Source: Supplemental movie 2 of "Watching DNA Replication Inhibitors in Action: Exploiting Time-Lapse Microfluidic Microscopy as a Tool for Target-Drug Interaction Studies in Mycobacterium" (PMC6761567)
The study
The authors grow fluorescent reporter strains of Mycobacterium smegmatis in microfluidic chambers, add and remove drugs that affect DNA replication, and follow single living cells.

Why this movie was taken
It covers nalidixic acid (Ndx), a quinolone that acts on DNA gyrase. Top panel: strain with two tagged replisome parts, Alpha-EYFP (green, DNA polymerase III catalytic subunit) and DnaN-mCherry (magenta/red, beta clamp). Bottom panel: DnaN-mCherry (magenta/red) and ParB-mNeon (green, marks the replication origin region, oriC). The blue background is probably the transmitted-light (DIC) image. Normal medium from 0 to 300 min, Ndx at 10x IC50 from 300 to 600 min, then drug-free medium. Images every 10 min, 37°C; printed clock in minutes. Scale bars 5 µm.

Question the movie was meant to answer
Do the replisome signals, the oriC signals and cell growth change when Ndx is added and when it is removed, and if so how and when?

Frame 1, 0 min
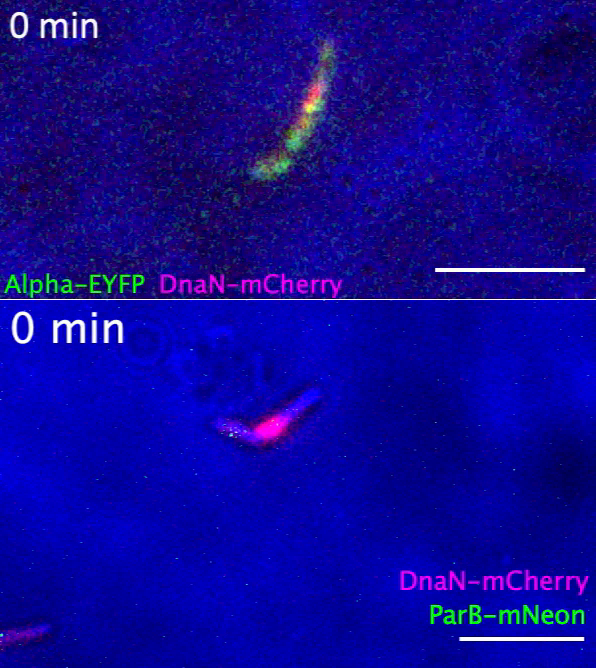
Each rod is a *Mycobacterium smegmatis* cell, which grows at its poles and copies one circular chromosome from oriC. Two replication forks set out from there, usually staying close enough together to look like one or two spots. At each fork, DnaN clamps hold the polymerase on DNA, so clamps loaded in numbers appear as a focus and free protein as haze. ParB binds parS sites near oriC, so its foci report origin number and position. Gyrase removes the positive supercoils that build up ahead of forks. Nalidixic acid traps gyrase on cut DNA, and the experiment will ask whether this stalls or dismantles replisomes, blocks origin separation or stops growth, and whether washout reverses it.

For now the cells are in drug-free medium. The Alpha/DnaN cell, roughly 5 µm long, is probably replicating: DnaN is concentrated off-centre and overlaps Alpha at one spot, while the remaining Alpha is patchy along the cell, perhaps unbound polymerase or noise in a dim signal. The DnaN/ParB cell has one strong DnaN accumulation beside its bend, also consistent with active replication. The bend could be a division site or simply a curved cell. ParB gives only faint specks in the opposite arm, so origins cannot be counted yet. A single frame cannot show growth or fork progress.

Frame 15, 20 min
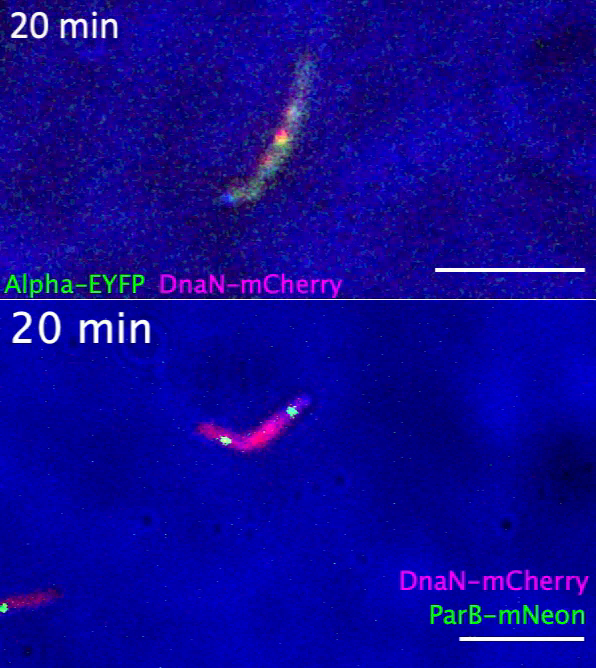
The DnaN/ParB cell has at least two oriC copies already well apart, and it may now be finishing a replication round. ParB resolves into one focus in each arm by 10 min, on either side of the DnaN mass and about 3 µm apart, with little further separation by 20 min. The origins had therefore probably separated before filming began, and a focus shift is the likeliest reason ParB was faint at 0 min. DnaN stays concentrated between them at 10 min, as expected if forks still copy the chromosome there, then spreads through both arms by 20 min. Because ParB stays sharp, blur alone is an unlikely cause; clamp unloading at termination would fit, but so would forks moving apart, and one time point cannot decide.

In the Alpha/DnaN cell, DnaN is patchier at 10 min, then forms a compact spot overlapping Alpha near midcell, so replication probably continues. Neither cell's elongation exceeds measurement uncertainty.

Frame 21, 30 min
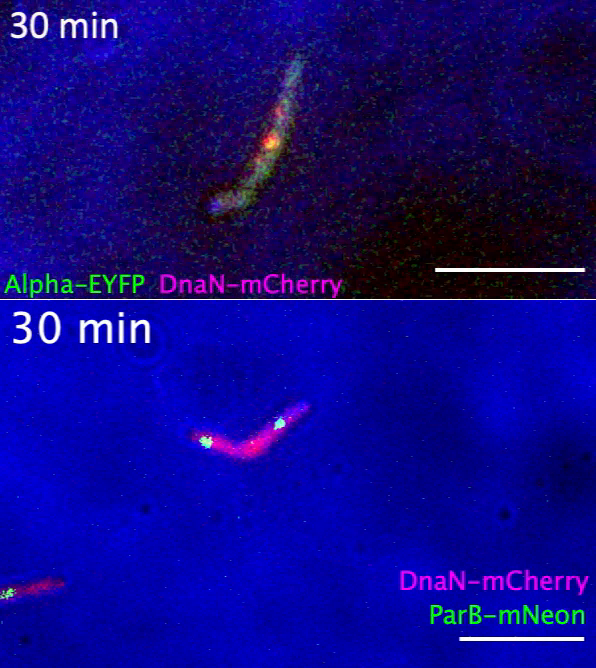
In the Alpha/DnaN cell, at least one replisome probably remains on the chromosome: DnaN and Alpha still overlap in a compact spot near midcell, about as far from either pole as before. A weaker DnaN patch lies closer to one end, but it could be a second fork or noise.

In the DnaN/ParB cell, the two origins stay about 3 µm apart, yet both sit roughly half a micrometre farther along the same arm direction. One is now nearer its pole and the other farther from its own. Each displacement follows its own arm, which favours a shift of the linked chromosomes over misaligned images, although one interval cannot exclude some registration error. No further segregation is apparent.

DnaN remains spread out but strongest near the bend, between the origins. This weakens the termination reading, since some clamps may still be on unfinished DNA there. Both cells measure slightly longer, close to the measurement limit.

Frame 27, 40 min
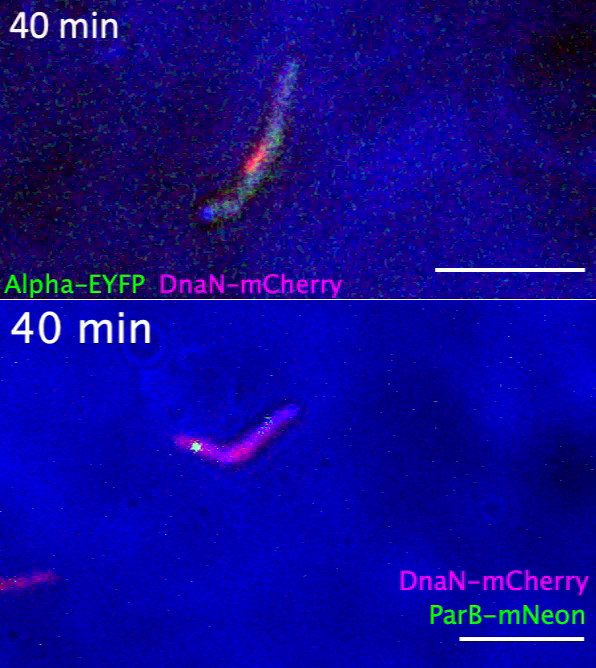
In the Alpha/DnaN cell, clamps probably remain loaded on replicating DNA, but their arrangement has changed. The compact DnaN spot becomes a streak roughly 1 µm long, centred almost half a micrometre nearer the curved end after allowing for whole-cell drift. Two forks moving slightly apart, or clamps left on newly copied DNA behind them, could produce this. Alpha no longer forms a clear spot with DnaN and looks patchy along the cell. Polymerase exchanges at forks while clamps persist in other bacteria, but with so dim a signal, poor focus is an equally good explanation.

The DnaN/ParB cell probably still has two separated origins. One ParB focus stays sharp while its partner fades to faint specks at nearly the expected place, still about 3 µm away; the altered cell outline favours a focus change over loss of ParB from DNA. DnaN remains spread out and strongest near the bend, so termination is unresolved. Neither cell shows clear elongation or division.

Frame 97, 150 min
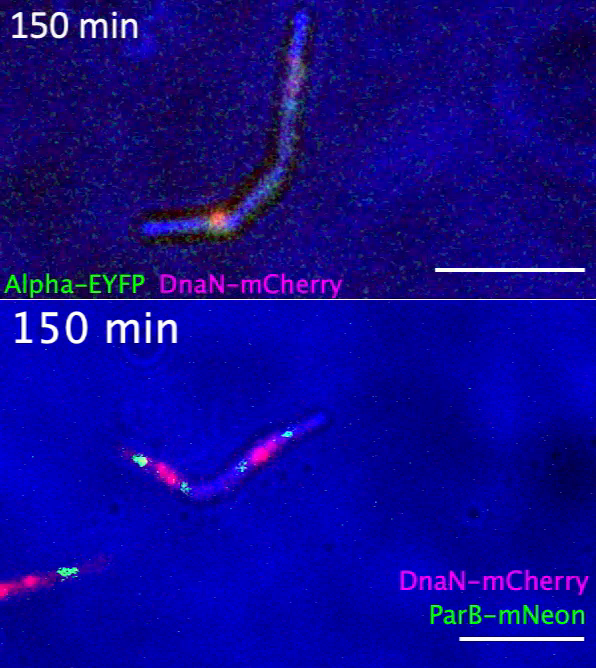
Both cells finish one replication round and start the next on each sister chromosome, without visible division.

In the DnaN/ParB cell, clamps stay dispersed until a DnaN focus forms beside one origin by 60 min and beside the other by 70 min. That near-synchronous loading at both origins supports termination for the earlier spread, so my caution at 30 min was probably misplaced. Each origin then duplicates quickly: extra ParB foci are visible in both arms by 80 min, within about 20 min of clamp loading, and by 150 min the four origins form two pairs flanking a DnaN focus, with partners about 2 µm apart. The DnaN-poor bend between them is a plausible future division site.

In the Alpha/DnaN cell, the midcell focus persists to 70 min, disperses by 90 min, and is replaced at 100 min by a strong DnaN/Alpha focus in one half and a weaker one in the other, probably two new replisome sites. The gap between rounds is therefore no more than about 20 min.

The Alpha/DnaN cell lengthens from 6-7 to about 11 µm and the DnaN/ParB cell from about 6 to 9-10 µm, giving a drug-free baseline for growth and for how quickly clamps reload.

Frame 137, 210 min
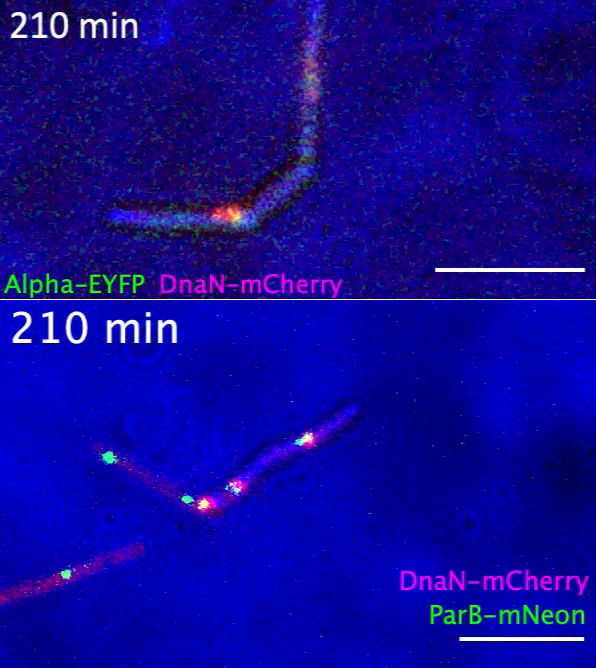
The DnaN/ParB cell appears to finish the round it began at 60-70 min on both sister chromosomes and starts another, all before the drug. Its two DnaN foci persist to 170 min, then disperse by 180 min while ParB stays sharp, suggesting clamp unloading at termination after roughly 100-110 min of copying. Clamps return at the inner origin near the bend by 200 min, then at both origins of the longer arm by 210 min; the outermost origin of the other arm has none yet. Initiation is thus less synchronous than before. A fifth ParB focus beside the bend replisome suggests that this origin has already duplicated.

In the Alpha/DnaN cell, replication probably continues: its strong focus broadens into two adjoining spots, perhaps separating forks, and a weaker second site persists. The near pole moves farther from that focus, consistent with polar growth. The DnaN/ParB cell reaches about 12 µm, still without resolvable separation into daughters.

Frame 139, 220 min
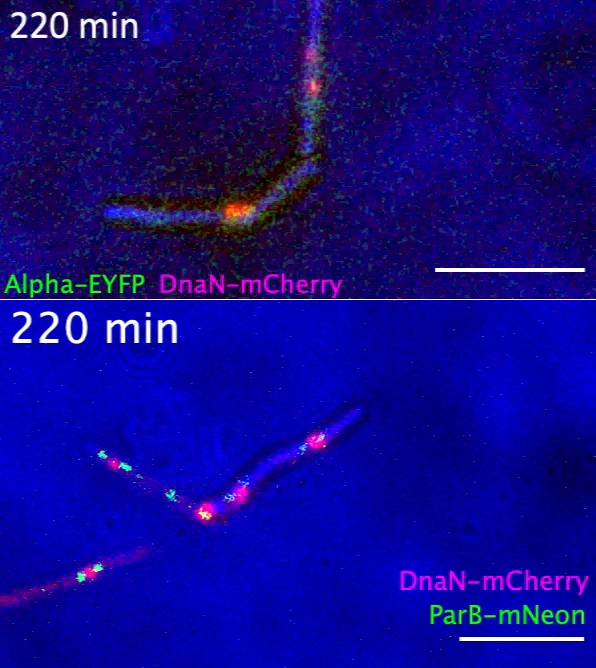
The DnaN/ParB cell has now begun the new round at its last idle origin. Within this drug-free interval, the outermost origin gains a DnaN focus and resolves into two ParB foci about 1 µm apart, flanking the clamps. Loading, copying of the origin region and initial sister separation therefore fit within roughly 10 min, making initiation staggered rather than blocked there. The inner pair near the bend spreads from about 0.7 to 1.5 µm, supporting the earlier inference that this origin had duplicated; one sister stays with the replisome as the other moves outward. A neighbouring cell also goes from one ParB focus to two around a new DnaN focus.

In the Alpha/DnaN cell, the strong replisome regroups into one compact spot, weakening the separating-forks reading. The weaker site sharpens into two DnaN spots, perhaps forks. A gap in the outline at the bend between the sites could be a developing septum, although focus could mimic it.

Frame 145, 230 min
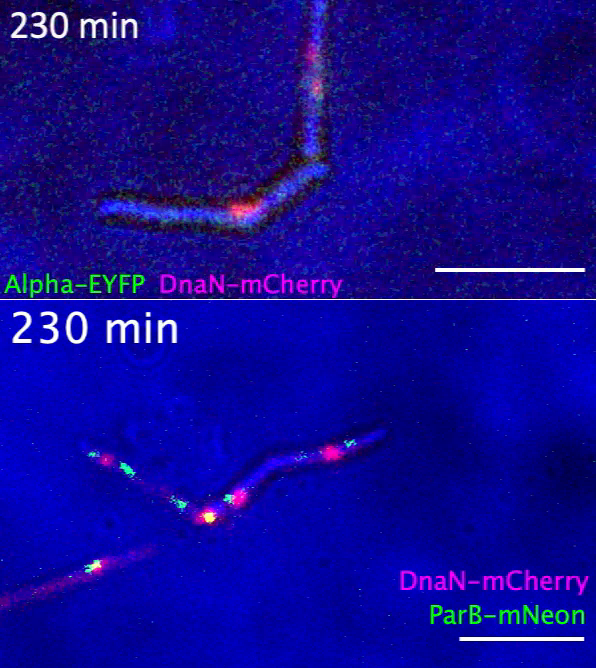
The DnaN/ParB cell is now moving newly copied origins apart at both ends, still in drug-free medium. In the longer arm, the outer replisome gains a clear ParB focus on its pole side. With the fainter one on its inner side, this makes a pair about 2 µm apart flanking DnaN, so this origin has probably duplicated. The outermost pair of the other arm widens from about 1.1 to 1.5 µm, again around DnaN. At least seven ParB foci are visible. The inner pair near the bend narrows slightly, and a neighbour's two foci regroup into one over its DnaN; new sisters may still move back together, though focus or overlap could mimic this.

In the Alpha/DnaN cell, both replisome sites persist. Alpha dims along with its background, so polymerase loss is not established. The focus-to-pole distance grows by roughly 0.3 µm while the focus-to-bend distance stays constant, supporting polar growth. The sharper kink favours a division site at the bend, but daughter separation remains unproven.

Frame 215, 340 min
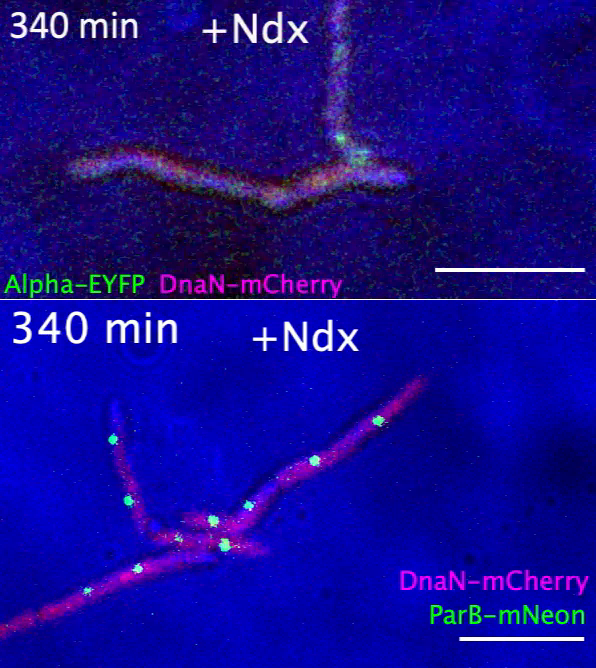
Within about 20 min of the drug label appearing, both strains lose their replisome foci while ParB stays bound at the origins. In the ParB-strain daughters, DnaN is already spread along the cells at 310 min. In the Alpha/DnaN cell and the ParB neighbour, foci are weaker at 310 min and gone or nearly gone at 320 min, Alpha no longer has clear foci, and nothing reforms by 340 min.

The young replisomes are the informative ones. The Alpha/DnaN cell had finished its previous round by 240 min, after about 130-140 min, and loaded two new foci by 250 min; the neighbour gained a strong focus by 280 min. They were only 30-70 min old, so premature disassembly is likely, probably because trapped gyrase or unrelieved supercoils stall forks. The ParB-strain daughters' foci, loaded at 200-220 min, were due to end about now and may have terminated normally.

Before the drug, both filaments divide at their bends: new poles slide past each other and lengthen. Each ParB-strain daughter appears to hold four origins, which barely move after 320 min. Elongation outlasts the replisomes: one Alpha/DnaN daughter grows from about 8.3 to 10.7 µm between 230 and 290 min and still reaches about 12 µm at 330 min, then gains almost nothing by 340 min.

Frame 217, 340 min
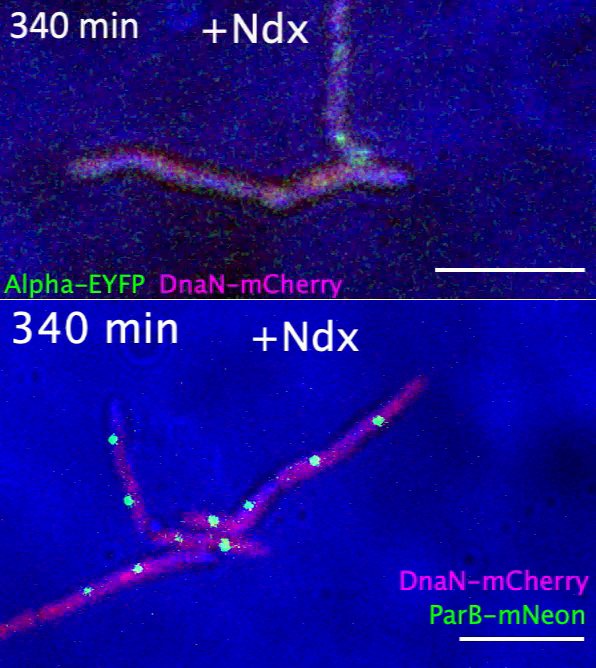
No biological time passes here: the clock stays at 340 min and the cells, ParB foci and DnaN distribution are unchanged, so this is the same time point held on screen. It says nothing new about whether growth or origin movement has stopped under nalidixic acid.

The held view does call for one qualification to the last note: replisome loss in the Alpha/DnaN strain may be incomplete. A diffuse DnaN patch overlapping Alpha remains between the bend and the contact with the sister cell, perhaps a few clamps and polymerases still on stalled DNA, although overlapping cell thickness or noise could produce it. Alpha also forms small bright spots near that contact without matching DnaN foci, so they are not good evidence of working forks.

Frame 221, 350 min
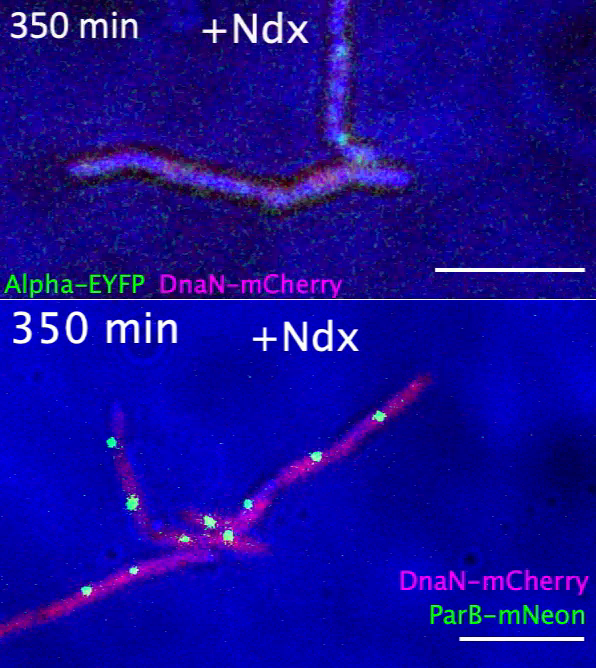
Ten more minutes of nalidixic acid bring no sign that replication is restarting. In the DnaN/ParB cells, DnaN stays spread along the rods, and the same ten ParB foci are visible with none newly split, so no origin has visibly duplicated. Most foci shift by 0.2 µm or less. One near the crossing cells moves about 0.4 µm, but its neighbours do not follow, so local chromosome motion or a focus change is likelier than renewed segregation. Persistent ParB foci show that the origin complexes outlast the replisomes.

In the Alpha/DnaN cell, the residual DnaN patch between the bend and sister contact keeps its strength relative to the rest of the cell, at about 1.1-1.2 times the level in the other arm; it only looks fainter because transmitted light rises. There is thus no evidence of further clamp loss. A small Alpha spot near the contact persists without matching DnaN.

Both visible tips of this cell stay in place within about 0.1 µm, whereas drug-free growth added about 0.4 µm per 10 min. This supports slowed elongation, although one interval cannot establish arrest.

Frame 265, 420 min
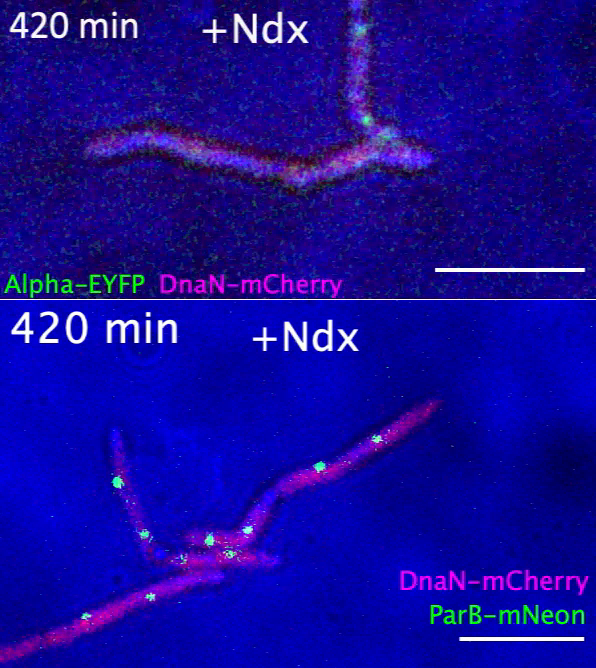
Nalidixic acid now holds both strains in a sustained block: replication has not restarted and elongation has almost stopped. Across 70 min, the Alpha/DnaN cell's two arms gain only about 0.2 µm together, and the upper ParB-strain cell gains perhaps 0.4 µm between its innermost origin and its tip, far below drug-free growth. Trapped gyrase may also hinder transcription or trigger a DNA-damage response, but these markers do not report either.

DnaN stays dispersed with no lasting focus, and no origin visibly duplicates. Ten ParB foci persist, so origins remain marked while replisomes are absent. They still drift: two origins in the short arm move about half a micrometre away from its pole. Compaction of the nucleoid could draw them inward; in a companion movie of HupB-tagged cells, the same drug condenses nucleoids into dense lobes within about 20 min. This movie has no nucleoid marker.

The weak DnaN patch between bend and contact holds at about 1.1-1.3 times the level in the other arm, which has a fainter enrichment of its own. Protein sitting in compacted nucleoids could produce both, as could clamps left on stalled DNA. Alpha spots near the sister contact persist without matching DnaN, perhaps retained or aggregated polymerase.

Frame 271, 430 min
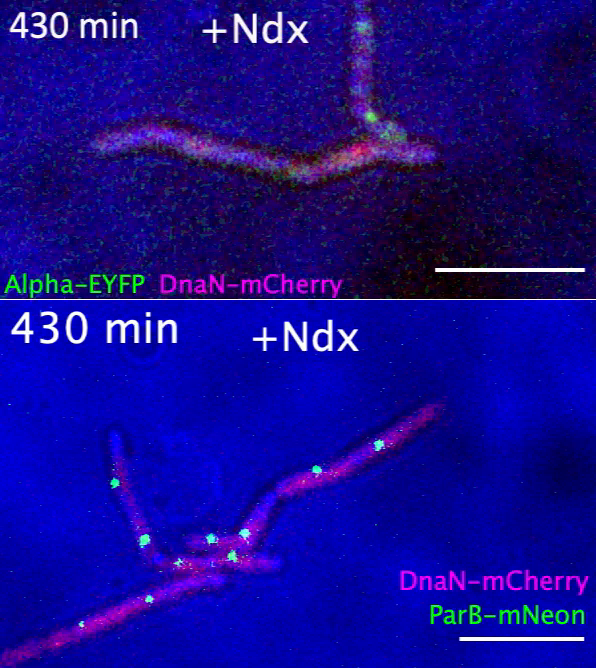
Replication and elongation remain blocked by nalidixic acid, with no real change in either strain's replisome markers. In the Alpha/DnaN cell, the patch between the bend and the sister contact looks more prominent because the transmitted-light signal falls nearby. DnaN itself changes little: it stays about 1.3 times as strong there as in the other arm, spread over 1 µm or more. Alpha is also slightly raised over the same stretch but forms no focus, so a working replisome is not established. Protein held in a compacted nucleoid, or a few clamps on stalled or repairing DNA, would both fit. The bright Alpha spot near the contact remains without DnaN, as before.

In the DnaN/ParB cells, no DnaN focus forms and the same ten ParB foci persist, with no visible origin duplication. Several neighbouring origins measure about 0.2 µm farther apart, too close to measurement error to show segregation. Allowing for whole-cell drift, neither end of the Alpha/DnaN cell moves measurably away from the bend, consistent with nearly stopped growth.

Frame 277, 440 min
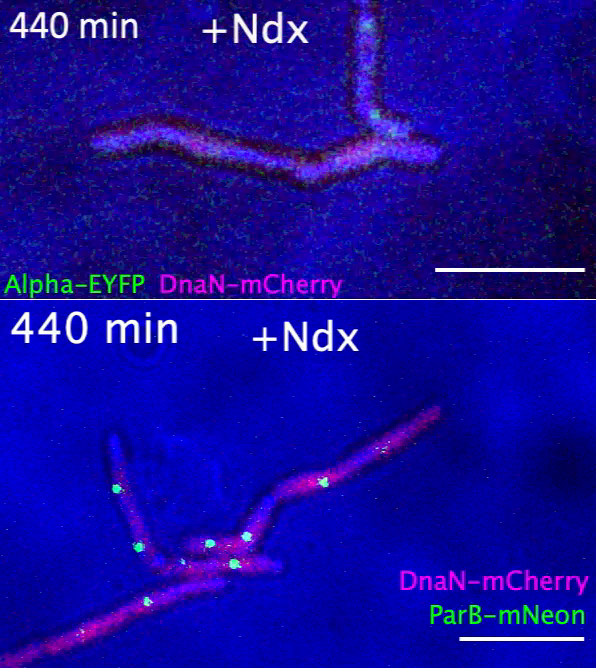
Nalidixic acid still holds both strains in the block, and replication has not restarted. In the Alpha/DnaN cell, the patch between the bend and the sister contact looks weaker as transmitted light rises, but DnaN there is unchanged, at about 1.3 times the level in the other arm, with Alpha again slightly raised. The enrichment is therefore steady and weak, neither building into a replisome nor dispersing. The Alpha spot near the contact dims in place, still without matching DnaN. Neither arm lengthens beyond measurement error.

In the DnaN/ParB cells, DnaN stays dispersed and no origin duplicates. Seven ParB foci remain clear, while three, including the outermost in each long arm, fade to faint specks near their expected positions. Neighbouring origins keep their spacing within about 0.1 µm, so a focus change is likelier than origin loss, although weaker ParB clustering cannot be excluded.

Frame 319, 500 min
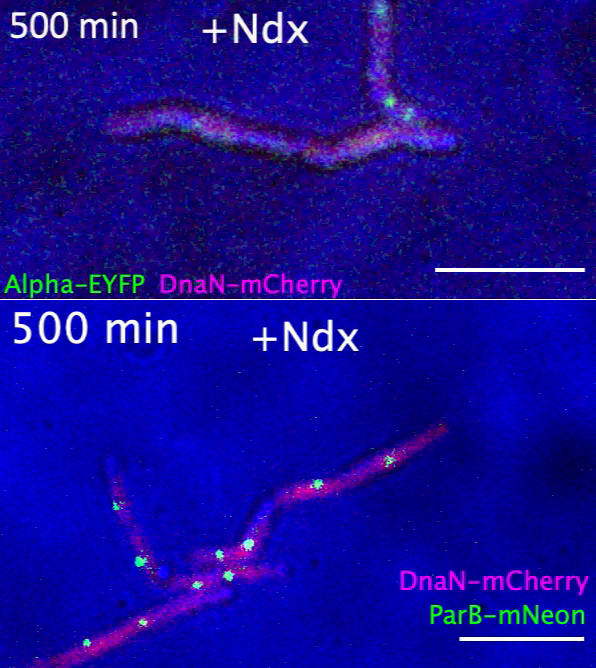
Nalidixic acid continues to block both strains: 200 min after the drug label appeared, replication has not resumed and growth is negligible. The Alpha/DnaN cell's arms and the upper ParB-strain cell change length by no more than about 0.2 µm over 60 min.

No origin duplicates. The three faint ParB foci return beside the seven clear ones, and some fade again in between, confirming a focus change over origin loss at 440 min. The chromosomes still rearrange: in the lower bent daughter, two origins stay about 2 µm apart until 480 min, then close to roughly 1.3 µm by 490 min and remain there. Local nucleoid compaction or relaxation could pull them together, since no replisome foci accompany the move.

In the Alpha/DnaN cell, the DnaN patch between bend and contact stays in one place at about 1.3-1.4 times the level in the other arm, with Alpha raised over the same stretch; its apparent swings follow the transmitted light. A fainter DnaN and Alpha enrichment persists midway along the other arm. Both bands are broad, so they may mark compacted nucleoids as easily as retained clamps. The sister's Alpha spot also persists, without matching DnaN.

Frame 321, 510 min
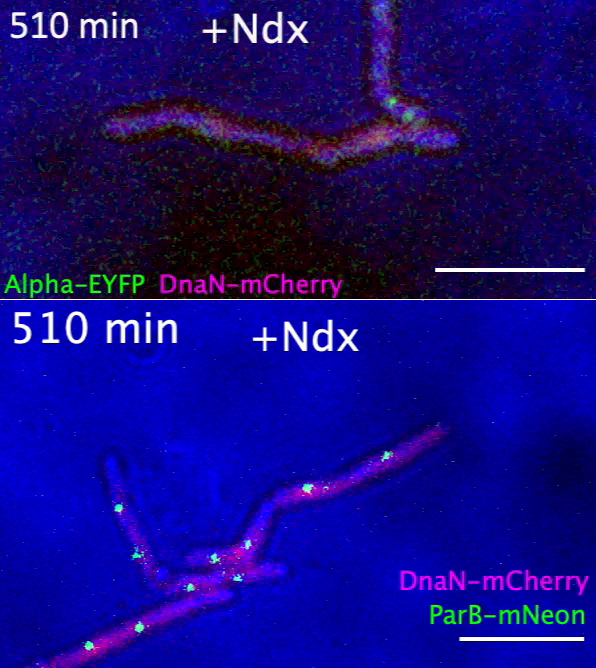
Nalidixic acid still blocks replication, but the chromosomes remain mobile inside cells that are barely growing. In the lower bent daughter, the two origins that had closed to about 1.3 µm move back to roughly 1.9 µm, so whatever drew them together is reversible. The short arm's pair meanwhile closes from about 2.5 to 2.0 µm. Opposite changes without DnaN foci favour local relaxation or fluctuation of the nucleoid, perhaps on DNA with altered supercoiling, over replication-linked segregation. They do not argue against overall compaction, since origins could still shift within compact nucleoids.

All ten ParB foci persist. A faint speck now sits about 0.7 µm from the origin just past the long arm's bend, but without DnaN and in one time point it is not evidence of duplication.

In the Alpha/DnaN strain, the weak DnaN patch between bend and contact remains. Of two Alpha spots at the contact, one dims while the other becomes more distinct, still without matching DnaN. The falling transmitted light exaggerates contrast here. Neither strain's visible tips advance measurably.

